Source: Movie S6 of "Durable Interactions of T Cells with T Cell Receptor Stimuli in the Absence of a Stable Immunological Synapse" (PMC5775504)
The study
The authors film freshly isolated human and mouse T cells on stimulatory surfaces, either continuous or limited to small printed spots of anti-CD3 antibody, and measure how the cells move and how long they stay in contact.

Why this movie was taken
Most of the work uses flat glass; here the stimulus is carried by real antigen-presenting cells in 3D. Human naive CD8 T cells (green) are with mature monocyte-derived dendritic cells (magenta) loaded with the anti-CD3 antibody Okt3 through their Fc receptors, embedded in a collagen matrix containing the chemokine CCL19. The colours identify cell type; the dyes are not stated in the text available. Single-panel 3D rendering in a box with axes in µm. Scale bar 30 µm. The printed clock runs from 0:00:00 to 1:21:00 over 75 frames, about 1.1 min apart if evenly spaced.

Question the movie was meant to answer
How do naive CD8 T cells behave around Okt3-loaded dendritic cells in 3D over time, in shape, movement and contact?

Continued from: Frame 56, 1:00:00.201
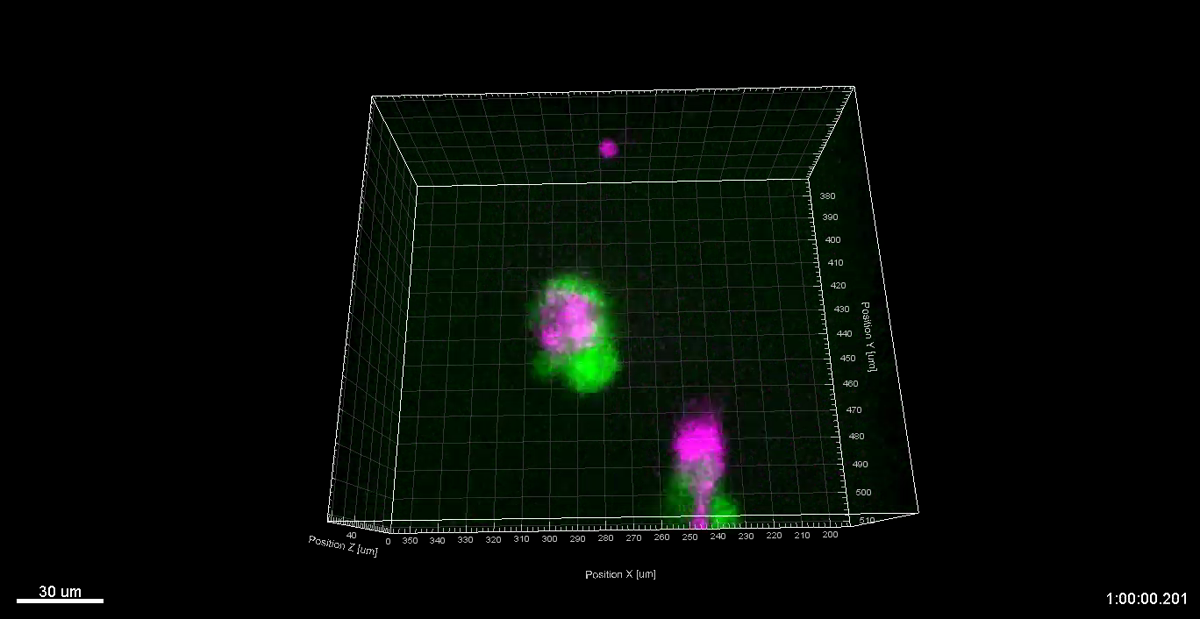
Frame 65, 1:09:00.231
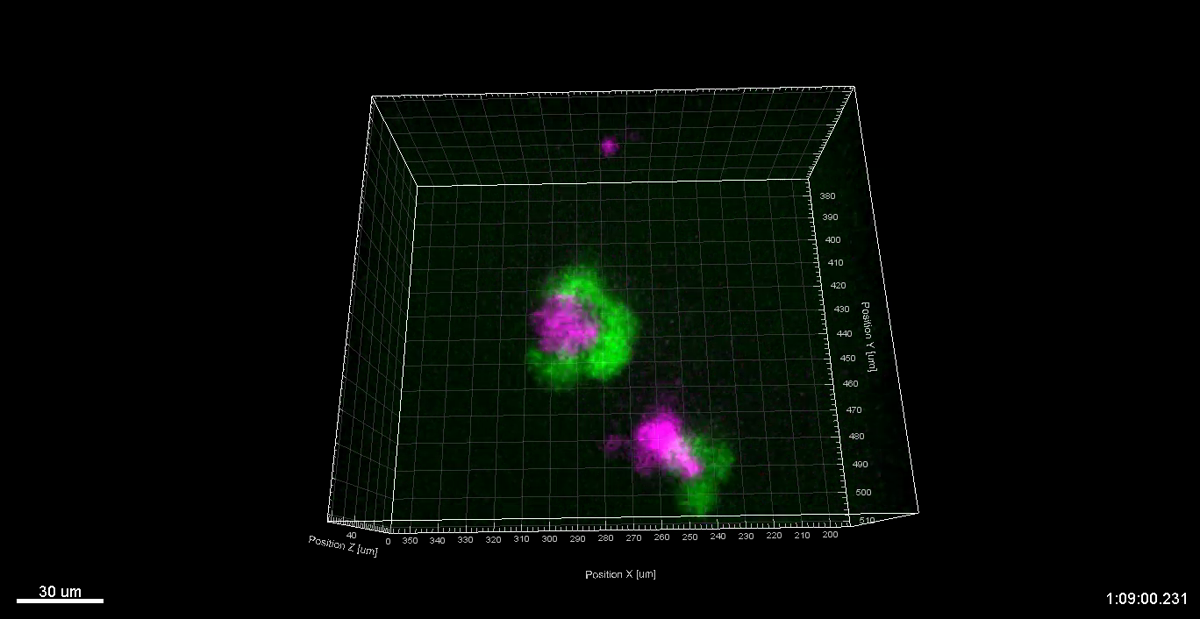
The second dendritic cell turns and pulls ahead while its T cells stay at its rear, which fits durable tethering but not rigid towing. Its narrow rear shortens by about 65 min and a new front swings toward the first cluster by 66 min. Its centre advances roughly 15 µm between 64 and 69 min, while the T cell material shifts inward by only about 6 µm, until two lobes lie clear of the volume's edge at 69 min. Okt3–CD3 bonds probably hold them while the dendritic cell's actomyosin pulls forward, though they could be sliding back or crawling along themselves. Their contact has lasted about 17 min.

On the first dendritic cell, contact reaches 69 min. The compact T cell mass, partly underneath at 60 min, spreads up its flank. The T cells push out several short lobes at 65 min, then form a three-lobed crescent from the top, around one flank, to the underside. This suits continued protrusion within a confined contact, and perhaps three T cells.

A free T cell lies about 10 µm from the second dendritic cell at 65 min and is gone by 66 min; capture or departure are both possible.

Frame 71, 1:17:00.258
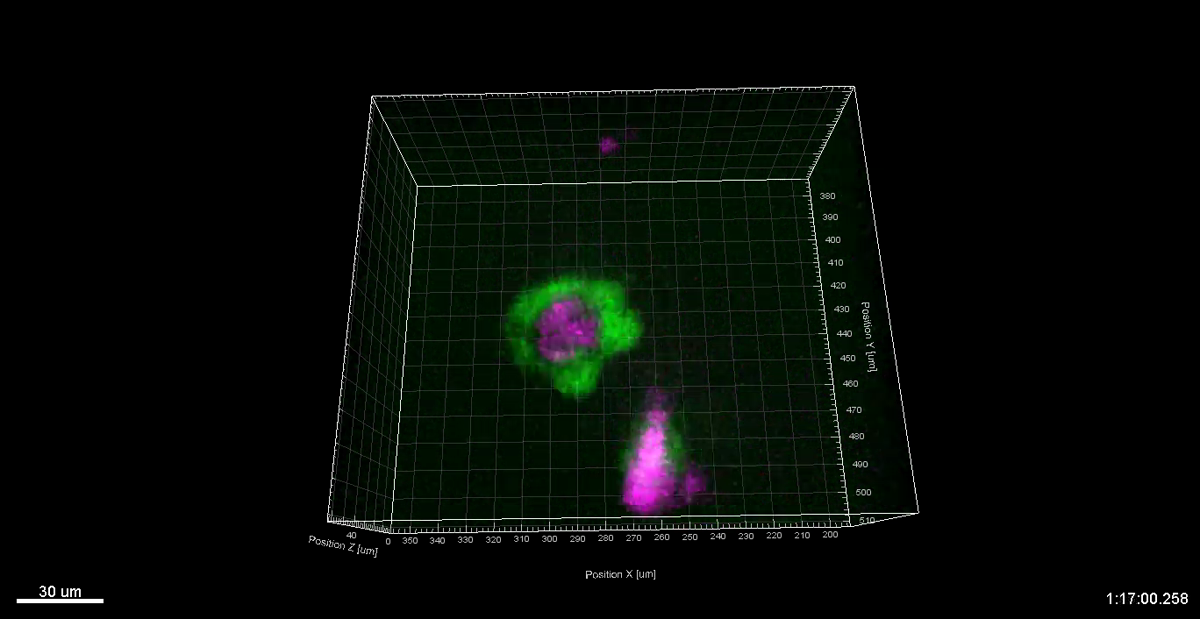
The T cells on the first dendritic cell spread onto its last bare flank and now nearly encircle it, with contact reaching 77 min. The upper T cell material shifts toward that flank at 70 min, puts out a faint extension at 71 min, and coats more of the side by 76–77 min. On the opposite side the compact mass, partly underneath at 60 min, has climbed to mid-flank, while another lobe persists beneath. Okt3 probably lies over much of the dendritic cell surface, so actin-driven spreading can form new CD3 contacts without giving up old ones. This suits a mobile, confined contact, though a T cell emerging from depth could contribute. The dendritic cell dims progressively, as does nearby debris, so this is probably dye bleaching rather than damage by the T cells.

The second dendritic cell reverses its polarity: its centre moves roughly 8 µm back toward the volume's edge between 71 and 74 min, its broad end now facing that edge, and it then narrows into a cone. The T cells gather around its former rear, then lie along its flank and, by 76–77 min, across its face, so they are not simply towed; they probably slide or are passed by. After about 25 min of contact their signal covers as large an area as before, mostly overlapping the cone, so they have not been lost.

No free T cell is evident, so new capture is untested.

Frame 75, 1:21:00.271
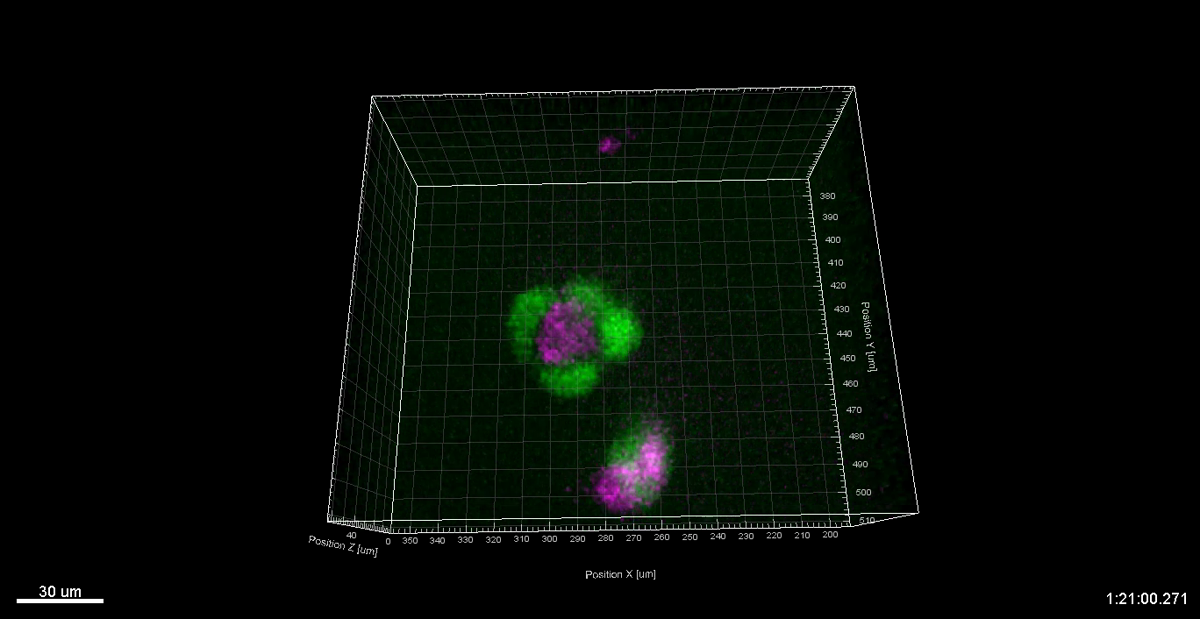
The T cells on the first dendritic cell end the movie still attached, after at least 81 minutes, but their nearly continuous coat separates into distinct masses. The compact cell at mid-flank stands apart by 80 min, the underside lobe flattens against the dendritic cell, and a notch opens between the upper flank and the top by 81 min. This now suggests three or four T cells, each probably pulling in its edges while Okt3–CD3 bonds hold the rest. They shift only a few micrometres, so this is a quieter, confined phase, not clearly a stable synapse.

The second dendritic cell retracts its pointed tip and side process, then bends. Its T cells stay with it, covering much of its face and emerging on its other flank from 78 min; contact reaches about 29 min. They have therefore shifted from its rear to the opposite side without visibly letting go.

Overall, long attachment coexists with intermittent movement, favouring confined kinapse-like contacts, though signalling was not measured and cell identities remain uncertain.

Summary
Naive CD8 T cells crawl through collagen, probably stimulated by CCL19 acting on CCR7, until Okt3 on a dendritic cell engages CD3 and holds them. At least two T cells are already on the first dendritic cell at clock zero. T cell material remains there to 81 min, shifting between flanks, underside, tip and face (notably 15–21, 24–36 and 36–47 min; at 40 min nearly all of it lies on one side). Brief quiet spells interrupt this (6–8 min). From 60 to 77 min a compact mass climbs from partly underneath to mid-flank, and the T cells nearly encircle the dendritic cell by 77 min, then separate into three or four masses. Debris drifts about 20 µm alongside this cluster, so its slow displacement is mostly sample drift, not migration; debris also fades with it, so its dimming is probably bleaching. Free T cells alternate between stretched and compact shapes, cover roughly 10–30 µm per minute and sometimes pass close by; captures near 22 and 53–54 min are possible, the first more likely, but unproven. The second dendritic cell appears at 47 min, acquires T cells by about 52 min, advances, draws back, turns and reverses, and still carries T cell material at 81 min.

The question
The movie answers partly. Contact is prolonged: T cell material persists on the first dendritic cell in every frame and on the second for about 29 min. Attached T cells do not stay round and fixed; they cap, lobe and shift over the surface (15, 40, 60 and 77 min), while free cells crawl rapidly between 0 and 53 min. Long attachment with continued, confined movement favours kinapse-like contact over uniformly stable synapses; confined migration of a kinapse is known to allow durable interaction (PMC6643047). However, borders are unresolved until late and several minutes are unrecorded (31–34, 44–47, 54–57 and 71–74 min), so individual contact times are unknown and exchange of cells is possible. Lobe retraction or cluster rotation could mimic sliding, signalling was not measured, and no antigen-presenting cell without Okt3 is shown for comparison.

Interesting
First, a free T cell passes within about 5 µm of the cluster without visibly joining (16–17 min), yet probably the same cell turns back and joins its underside at 22 min. Capture may need sufficient membrane contact, or attached T cells may occupy much of the available Okt3. Confidence is moderate for the pass and return, since depth may separate the cells, and low for the cause. Test by tracking in full 3D while varying Okt3 dose and T cell number.

Second, the second dendritic cell moves while T cells stay with it, but they lag as it advances (64–69 min) and end on its other side after its reversal (71–78 min). Migrating dendritic cells might drag T cells that also slide. Confidence is moderate for joint movement, low for towing. Test with membrane markers, and inhibit dendritic cell myosin before mixing.

Third, one compact T cell mass keeps mainly to one lower flank (47–60 min) while others shift, then climbs that flank slowly by 77 min, and the masses separate by 80–81 min. T cells may differ in how firmly they arrest, or tighten with sustained signalling. Confidence is low. Test with differently dyed T cells carrying calcium reporters.

